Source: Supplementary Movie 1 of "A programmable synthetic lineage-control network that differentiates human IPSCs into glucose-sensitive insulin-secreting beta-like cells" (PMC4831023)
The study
The authors build a synthetic gene network, controlled by the food additive vanillic acid (VA), meant to control the pancreatic transcription factors Ngn3, Pdx1 and MafA. Different VA doses are meant to set different expression states.

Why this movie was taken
It follows the network's reporters live at one dose, medium VA (2 µM). The cells are human mesenchymal stem cells immortalised with telomerase (hMSC-TERT), co-transfected with four plasmids: a VA receptor (MOR9-1), the VA-dependent transactivator VanA1, a unit carrying Ngn3, a fluorescent timer and a small hairpin RNA against genomic Pdx1, and an EYFP reporter. Three fluorescence panels, left to right, are labelled Blue, Red and Yellow. Blue is the newly made form of the timer and red its matured form; both report the Ngn3/hairpin unit. Yellow is EYFP, standing in for the Pdx1/MafA unit, driven by the same promoter. The printed clock runs from about 3 min to about 59 h; the frame interval is not stated. Scale bar 500 µm.

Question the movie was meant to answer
At medium VA, which reporters become visible in the cells, and when?

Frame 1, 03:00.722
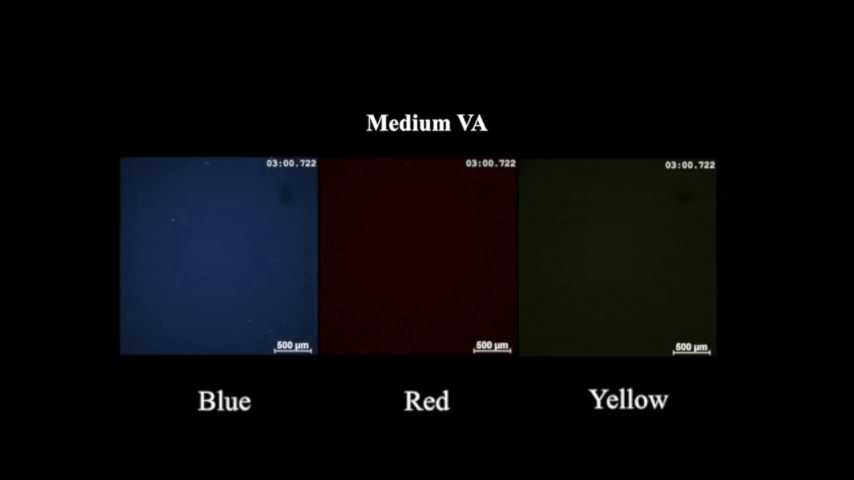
These human mesenchymal stem cells carry a sensing circuit built from a receptor and a transcription factor. In other mammalian work, odorant receptors of this family raise cAMP through Gs, and PKA then activates CREB-dependent promoters; VA-bound MOR9-1 presumably does the same here. VanA1 binds operator DNA and activates transcription until VA releases it. VA could therefore both promote VanA1 production and, at higher doses, block its action, so a middle dose could switch on a unit that a high dose silences. Here 2 µM VA tests whether the Ngn3/hairpin unit runs, whether the Pdx1/MafA stand-in runs, or both. The timer protein should fluoresce in its new form first and in its mature form only after the chromophore has aged, so it reports recent and older synthesis. EYFP follows its own promoter, shared with the Pdx1/MafA unit.

At about 3 min, neither output is convincingly on. The diffuse haze in the new-timer channel is probably medium or plate background. A few faint specks stand out from it, but a whole cell spans only a few picture elements at this magnification, so they could be autofluorescent cells or debris, or cells with leaky early expression. The near-empty field fits the time needed for signalling, transcription, translation and chromophore formation. Without transmitted light, unlabelled cells are invisible, so the frame says nothing about their number or health, and weak expression could lie below detection.

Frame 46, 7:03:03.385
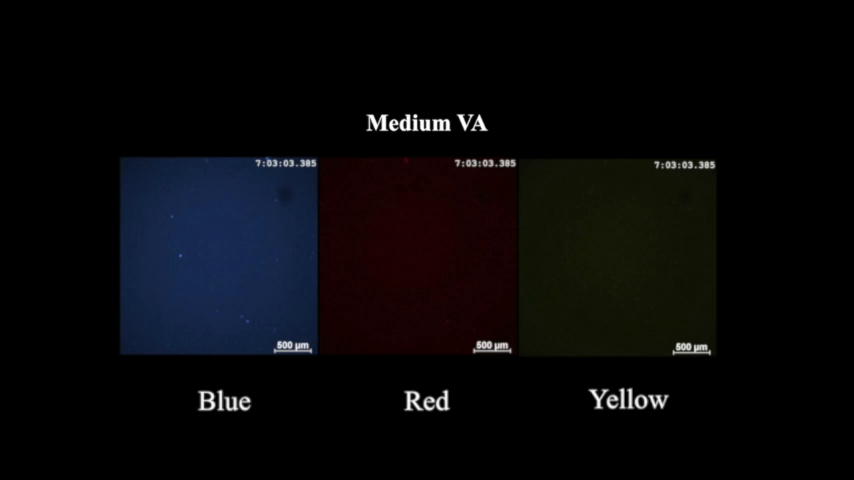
A few cells have probably begun making the timer protein, the first sign that the Ngn3/hairpin unit is running. New timer appears at one spot absent at the start, visible by about 4.5 h and clearly brighter at 6 and 7 h. Lower in the field, a faint spot present from the start brightens from about 6 h and gains a close neighbour by 6.5 h, and a cell toward the upper right also becomes visible. Gradual brightening in place suggests accumulating protein rather than drifting debris, though autofluorescent dying cells remain possible.

The strongest cell and the late-appearing member of the pair have no clear mature-form match, as expected if their timer is still young; known mCherry-based timers reach half-maximal mature signal in 4 to 28 h, depending on the variant [PMC8952768]. The pair's first member already has a faint mature signal by about 4 h, clearer from 5.5 h, so its timer may be older, or part of its signal may be autofluorescence. A lone mature-channel speck at the field's upper edge was faintly present from the start, so it is not evidence of maturation in these cells.

The EYFP channel shows no cell-shaped response, only a trace at the upper-right cell that could be autofluorescence. So few responders may reflect uneven plasmid uptake or early induction; the frames cannot show whether VA caused it.

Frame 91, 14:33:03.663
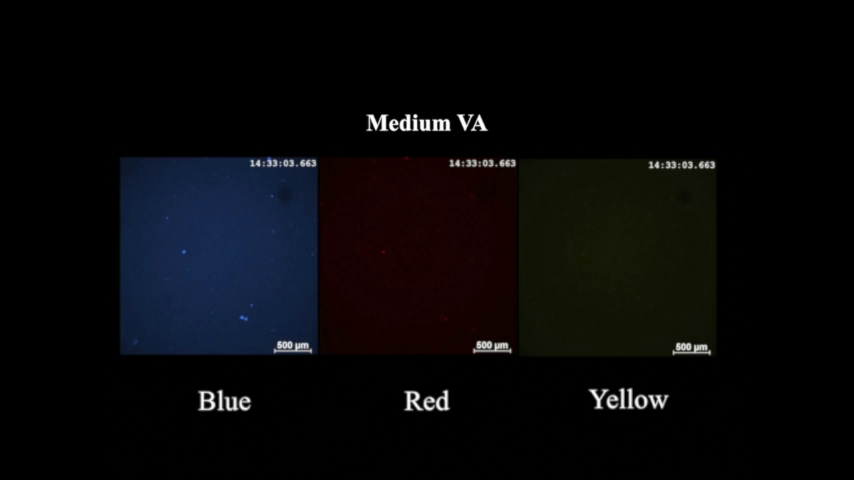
The Ngn3/hairpin unit is probably still producing timer while its earlier product matures. The strongest cell gains a mature-form counterpart at the same position, clear by about 9.5 h and roughly 5 h after its new form appeared, and that signal then strengthens steadily while the new form levels off. The delay fits slow chromophore maturation; new timer persisting as mature timer builds suggests continued synthesis, although slow maturation of an early pulse could look similar. In the close pair, both cells brighten strongly in the new form between 8 and 14 h, but only the member with the earlier faint mature signal shows one through most of this interval, so the two hold timer of different age.

New timer also brightens in a third cell near the pair and in the upper-right cell, where faint mature timer follows from about 10.5 h. The spots shift tens of micrometres in different directions, and the mature signals move with their new-form partners. This argues against stage drift and favours migrating cells over fixed debris. Responders remain few, probably reflecting limited co-transfection.

The Pdx1/MafA stand-in stays off or nearly so: from about 10 h a barely detectable EYFP speck coincides with the strongest cell, no brighter than a few other faint specks in that channel.

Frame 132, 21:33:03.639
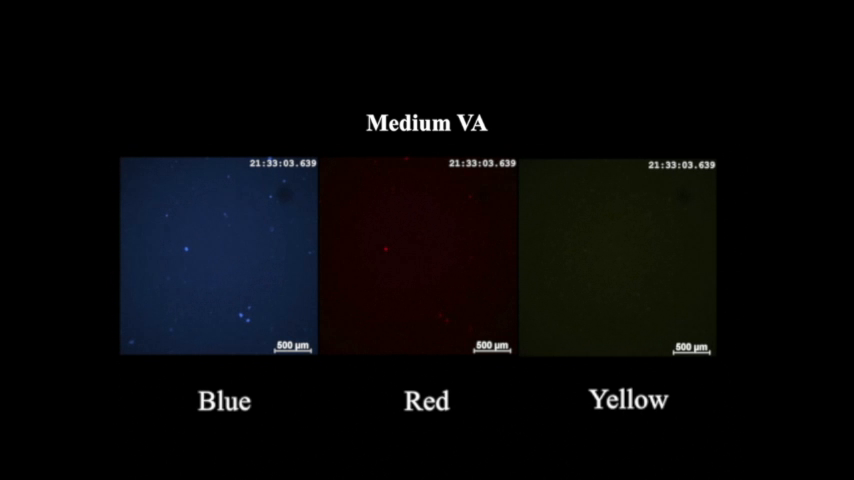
The Ngn3/hairpin unit is probably still being expressed, and matured timer is accumulating in more of the responding cells. In the strongest cell, mature timer intensifies steadily while the new form stays strong, now about 17 h after it first appeared. That persistence makes a single early pulse less likely, although a very slow-maturing timer variant could still explain it.

The close pair moves apart, from roughly 65 to 110 µm, and its second member gains weak mature timer from about 15 to 16 h, so each cell carries its own timer pool. At similar new-form brightness, that member gains mature timer about four times more slowly than the strongest cell, so start time alone may not set the balance of the two forms. The separation supports live, migrating cells; whether they are sisters is unknown, since no division was seen. The upper-right cell's mature timer also becomes clearer.

A few further cells become visible in the new form, in the upper half and the lower left, mostly without clear mature timer. They probably crossed detection later because of lower plasmid dose or delayed induction.

The EYFP channel shows no broad response, but very faint specks now persist at the strongest cell and the upper-right cell. The pair has none despite bright new timer. Weak promoter activity or autofluorescence could explain the specks.

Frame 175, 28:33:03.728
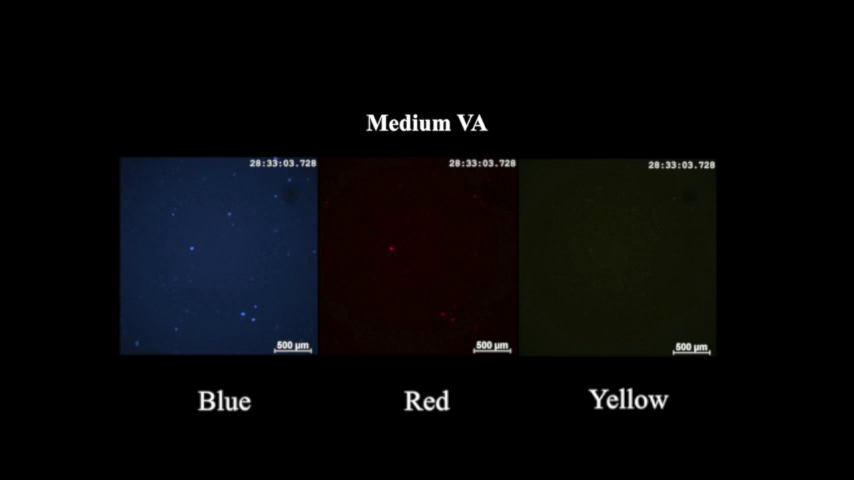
The Ngn3/hairpin unit sustains its output in the established cells while recruitment goes on slowly. The strongest cell keeps both forms some 24 h after new timer first appeared, but its new form dims by about a quarter near 23 h and its mature form then climbs only slowly. The pair's new form is much steadier over the same hours, so the cell itself may have slowed its synthesis, though a change in shape or focus is possible. In the pair, mature timer keeps rising, by about 70% in one member, so maturation still outpaces loss there. Their third neighbour gains a very faint mature match from about 25 h, extending the new-then-mature sequence to another cell.

An upper-central cell roughly doubles in new timer without clear mature timer, and several weak new-form cells cross detection late, so expression is uneven between cells. Most late responders still lack the mature form about 10 h after appearing, probably because their small timer pools leave it below detection.

The pair widens from about 110 to 160 µm, mainly through one member moving, which supports live migration; the field-wide jump near 23.5 h is stage displacement. The EYFP specks at the strongest and upper-right cells persist through that jump without clear growth, and the equally bright pair still shows none, so the Pdx1/MafA stand-in is at most weakly on in isolated cells.

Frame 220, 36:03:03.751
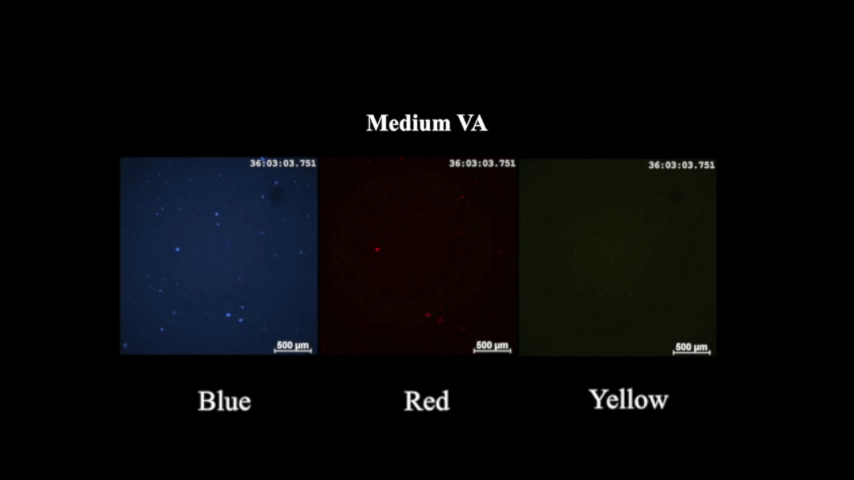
The Ngn3/hairpin unit is still on, and matured timer is probably reaching detection in cells with smaller pools. The strongest cell remains strong in both forms, with mature timer edging up. In one member of the pair mature timer rises by about 60% while its new form changes little, so stable protein is accumulating faster than it is diluted or degraded. The upper-central cell, bright in new timer for many hours, now has a faint mature match, as does a cell near the right edge. This supports the idea that many late responders lacked mature timer only because it was below threshold.

Recruitment continues: several weak cells appear or brighten in the new form, mostly in the left half, probably from low plasmid dose or late induction. The pair widens modestly to about 185 µm; the field-wide shift after 33.5 h is stage movement.

A faint EYFP-channel speck at the strongest cell grows slightly and becomes the brightest in that channel, and it jumps with the cell when the stage shifts, so it comes from the cell rather than from noise. The upper-right cell keeps a steady trace. The pair, with comparable new timer, has none, which argues against bleed-through. Weak promoter activity fits the growing speck, while autofluorescence could explain the steady one.

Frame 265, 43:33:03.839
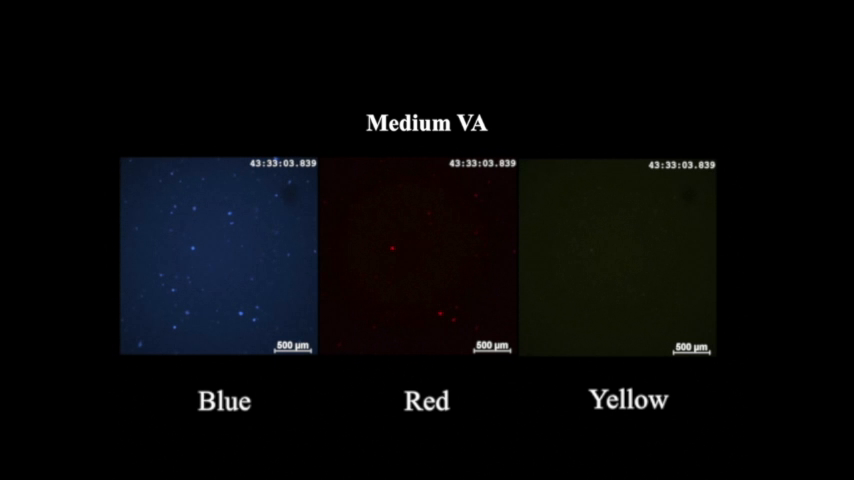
The Ngn3/hairpin unit is still producing timer, and recruitment continues. A weak cell in the upper left, first detectable near 35 h, brightens steadily in the new form, about threefold over this interval, without a clear mature match, so its pool is probably young or small. The upper-central cell's mature form about doubles, and a lower-left cell shows faint mature timer from about 40 h, extending maturation to more of the weaker responders. The strongest cell holds both forms roughly level, as expected if synthesis replaces timer that matures or is lost; in one member of the pair mature timer still climbs by about a quarter, so that balance has not been reached there.

After the stage jump before 37.5 h, the strongest cell moves a few tens of micrometres relative to its neighbours, and the pair widens slightly to about 200 µm, so these cells probably remain alive and motile.

The EYFP speck follows the strongest cell through both movements and holds its level, so it is a real signal from that cell. The pair, similarly rich in timer, shows nothing, so bleed-through is unlikely; weak promoter activity is the better reading, with autofluorescence still possible. The upper-right cell keeps its own faint, unchanging trace.

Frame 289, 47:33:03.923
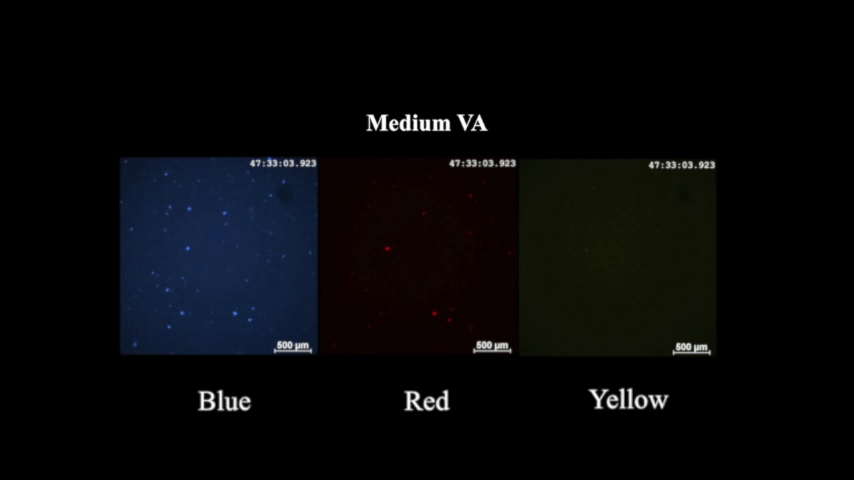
The Ngn3/hairpin unit remains on, and mature timer is crossing detection in more of the weaker cells. By 47.5 h, faint mature timer coincides with several new-form cells in the lower left. These signals are close to background, but their matching positions favour slow accumulation in small timer pools. The upper-left cell keeps strengthening in the new form and only now reaches the edge of a mature match, some 13 h after it began to brighten, so recent synthesis probably dominates there.

In the strongest cell and one member of the pair, mature timer rises by about a fifth, so maturation is running ahead of loss; the other member holds level. After the field-wide stage shift before 44.5 h, a left-hand migrating cell moves nearly 50 µm relative to its neighbours and dims slightly, while the pair widens slightly; these cells therefore probably remain alive and motile.

EYFP gains no convincing new cells. The strongest cell's speck persists and is the brightest in that channel, but it stays faint, so the Pdx1/MafA stand-in is at most weakly active in that cell and near or below detection elsewhere.

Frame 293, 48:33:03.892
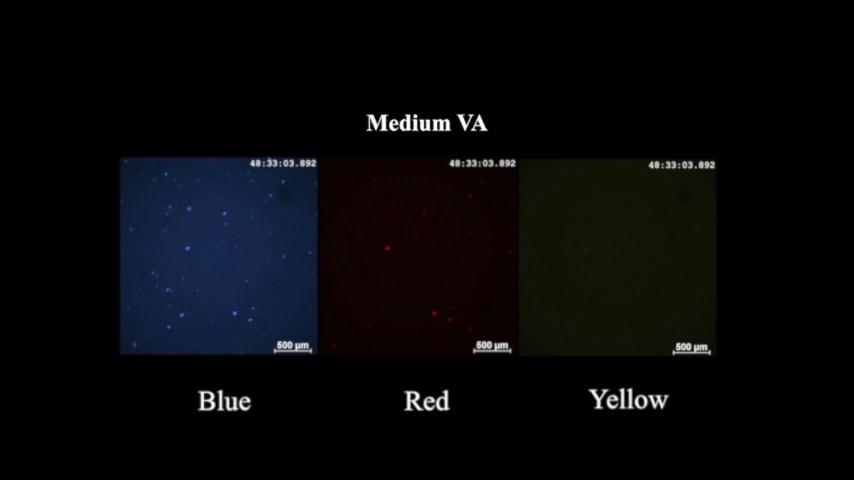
The Ngn3/hairpin unit shows no clear change in output over this hour. That is expected when synthesis, maturation and loss are slow, but an hour is too short to show that they balance. The strongest cell and the pair keep both timer forms, while the upper-left cell stays bright in the new form with only a marginal mature match.

One lower-left responder moves roughly 25 µm while its neighbours hold position, mostly in the second half-hour. This supports a live, crawling cell rather than fixed debris. Another cell above and to its left looks somewhat dimmer in the new form, perhaps through a change in shape or focus; an hour is too short to infer that its promoter has shut off.

The faint mature-form matches in the lower-left cells hold or strengthen slightly, so wider maturation is a lasting change rather than a flicker. EYFP gains no convincing cell; the strongest cell's speck is faint but still present, leaving the Pdx1/MafA stand-in near or below detection elsewhere.

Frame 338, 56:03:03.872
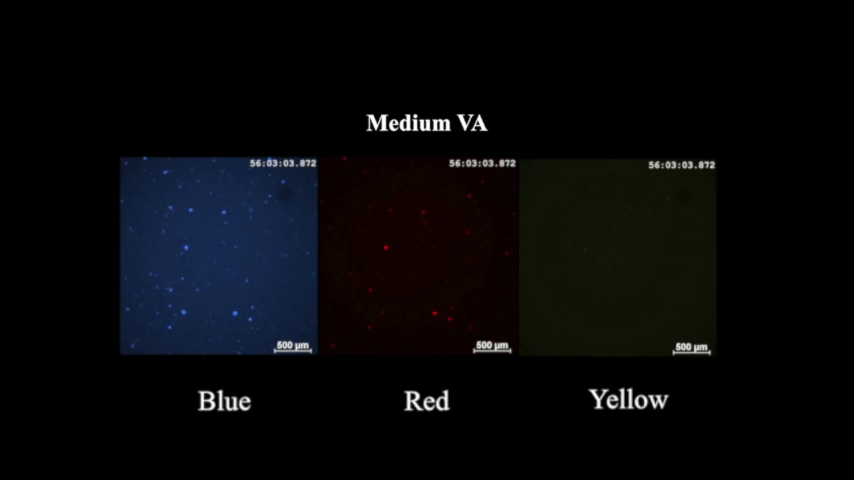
The weaker responders are now building a detectable pool of mature timer, so the Ngn3/hairpin unit's output is ageing in more cells. In one lower-left cell mature timer rises about fourfold while its new form stays level. A responder below it about doubles, and the upper-left cell rises nearly threefold. The upper-left cell's delay, some 13 h from first new form to first mature form, probably reflects time to cross detection as well as chromophore maturation. The upper-central cell's mature form strengthens too, and more weak cells appear in the new form.

Mature timer also rises further in the strongest cell and the pair, so production still outpaces loss. At 50.5 h the strongest cell briefly stretches into a bar about half as long again as its usual outline, in both timer forms, and is compact again by 51.5 h. No second cell separates, so this is probably a change of shape in a living cell, or a division that failed or left daughters too close to resolve. A bright lower-left cell whose mature timer is still faint moves roughly 40–50 µm, consistent with crawling.

The strongest cell's EYFP speck brightens by about a third after 51 h, while the upper-right cell's trace stays level. The pair, equally rich in mature timer, has none. Weak promoter activity is therefore likelier than bleed-through; no broad EYFP response appears.

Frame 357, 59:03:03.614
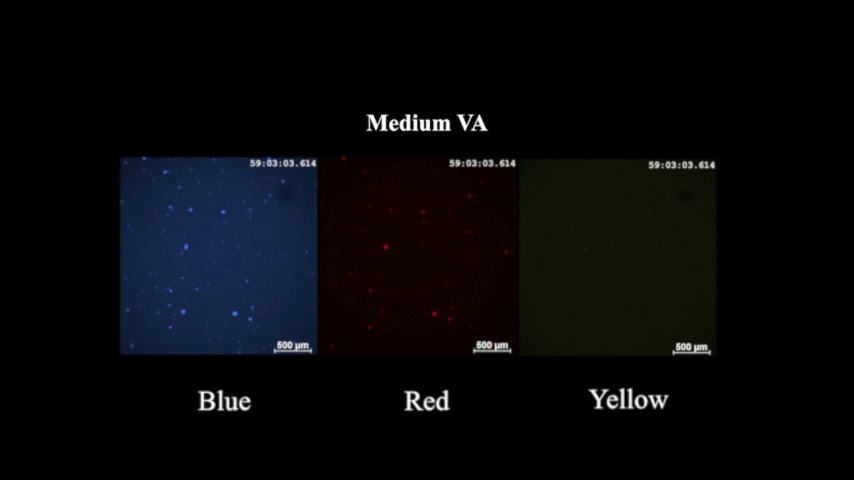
The Ngn3/hairpin unit ends the movie still on. The strongest cell and the pair keep both timer forms with no clear change over these 3 h, which could mean that synthesis now roughly replaces timer lost to maturation and turnover, but the window is short. The field as a whole has not settled: mature timer still rises by about a fifth in two lower-left cells, and the bright lower-left cell, long dominated by new timer, gains about a third, so ageing product is still accumulating in slower responders. No convincing new cell switches on.

The strongest cell's EYFP speck is slightly dimmer at 59 h than near 57 h but remains above its level before 51 h, so the late gain largely holds.

At 2 µM VA, then, new timer appears from about 4.5 h and mature timer faintly from about 4 to 5.5 h in one close-pair cell and clearly from about 9.5 h in the strongest cell. EYFP stays near or below detection except for a faint, slowly growing speck in the strongest cell and a steady trace in the upper-right one. This fits a dose that activates VanA1-dependent output but probably drives the Pdx1/MafA promoter too weakly to detect in most cells; without other doses, the movie cannot prove VA dependence.

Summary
The circuit is meant to turn VA into gene expression: MOR9-1 probably raises cAMP, and VanA1 then drives the Ngn3/hairpin unit until excess VA releases it from DNA. The timer reports that unit, and EYFP stands in for Pdx1/MafA. At 3 min, neither output is convincingly on. New timer appears in what becomes the strongest cell by about 4.5 h, and its matured form follows in place by about 9.5 h, fitting slow chromophore maturation. That cell keeps both forms to 59 h, so synthesis probably continues. More cells join throughout, fastest after about 25 h, and weaker ones gain mature timer mainly after 36 h. Within a cell, new timer tends to level off while mature timer keeps climbing for tens of hours, as expected if steady synthesis feeds a stable product. Only the strongest cells look level, and only in the last 3 h. Coordinated movement of matching signals suggests many are live, migrating cells. EYFP never rises broadly; one faint speck grows slowly in the strongest cell.

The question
At 2 µM VA, both timer forms become visible and EYFP essentially does not. New timer is detectable from about 4.5 h, in about 15 spots by 21.5 h and about 70 by 59 h. Mature timer is faint in one close-pair cell from about 4 to 5.5 h, clear in the strongest cell from 9.5 h, in about 7 spots by 21.5 h and over 30 by 59 h. The strongest cell's EYFP speck, traceable from about 10 h, persists and grows; the upper-right cell holds a steady trace that may be autofluorescence. Bleed-through is unlikely, because a pair cell equally rich in both timer forms shows none. The paper's high-VA movie (400 µM) opens on the same field with recognisably the same cells. There new timer in the strongest cell and the pair falls to about half in 4 to 6 h and almost vanishes by about 10 h, mature timer persists, and roughly 40 to 50 EYFP spots appear within about 20 h. EYFP is therefore detectable in this field, and its near absence at 2 µM is a real difference, although display settings may differ. The comparison supports dose dependence, but no zero-VA movie is available. The reporters show the Ngn3/hairpin unit, not Ngn3 protein or Pdx1 knockdown.

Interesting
First, cells switch on over tens of hours. Plasmid dose may set when each crosses detection, or receptor signalling may start at different times. The staggering is clear; the cause is not. A constitutive marker on each plasmid, or a single-copy integrated circuit, would separate these.

Second, cells differ in their balance of timer forms. At 48.5 h, the bright upper-left and lower-left cells have little mature timer, unlike the strongest cell; they became detectable only at about 35 and 27 h, so later synthesis explains much of this. Yet between 14.5 and 21.5 h the strongest cell gained mature timer about four times faster than a pair cell with similarly bright new timer, so turnover or maturation may also differ, unless uneven illumination contributes. VA washout or a translation block would measure maturation and loss.

Third, the strongest cell stays bright for over 50 h, and no completed division was seen in tracked responders; its brief stretch at 50.5 h produced no visible second cell. Low proliferation might preserve plasmids and timer, perhaps through transfection stress or Ngn3 itself, which drives cell-cycle exit in pancreatic progenitors partly by raising Cdkn1a [PMC5425251]. This is speculative at this resolution. EdU labelling with a nuclear marker, comparing circuits with and without Ngn3, would test it.

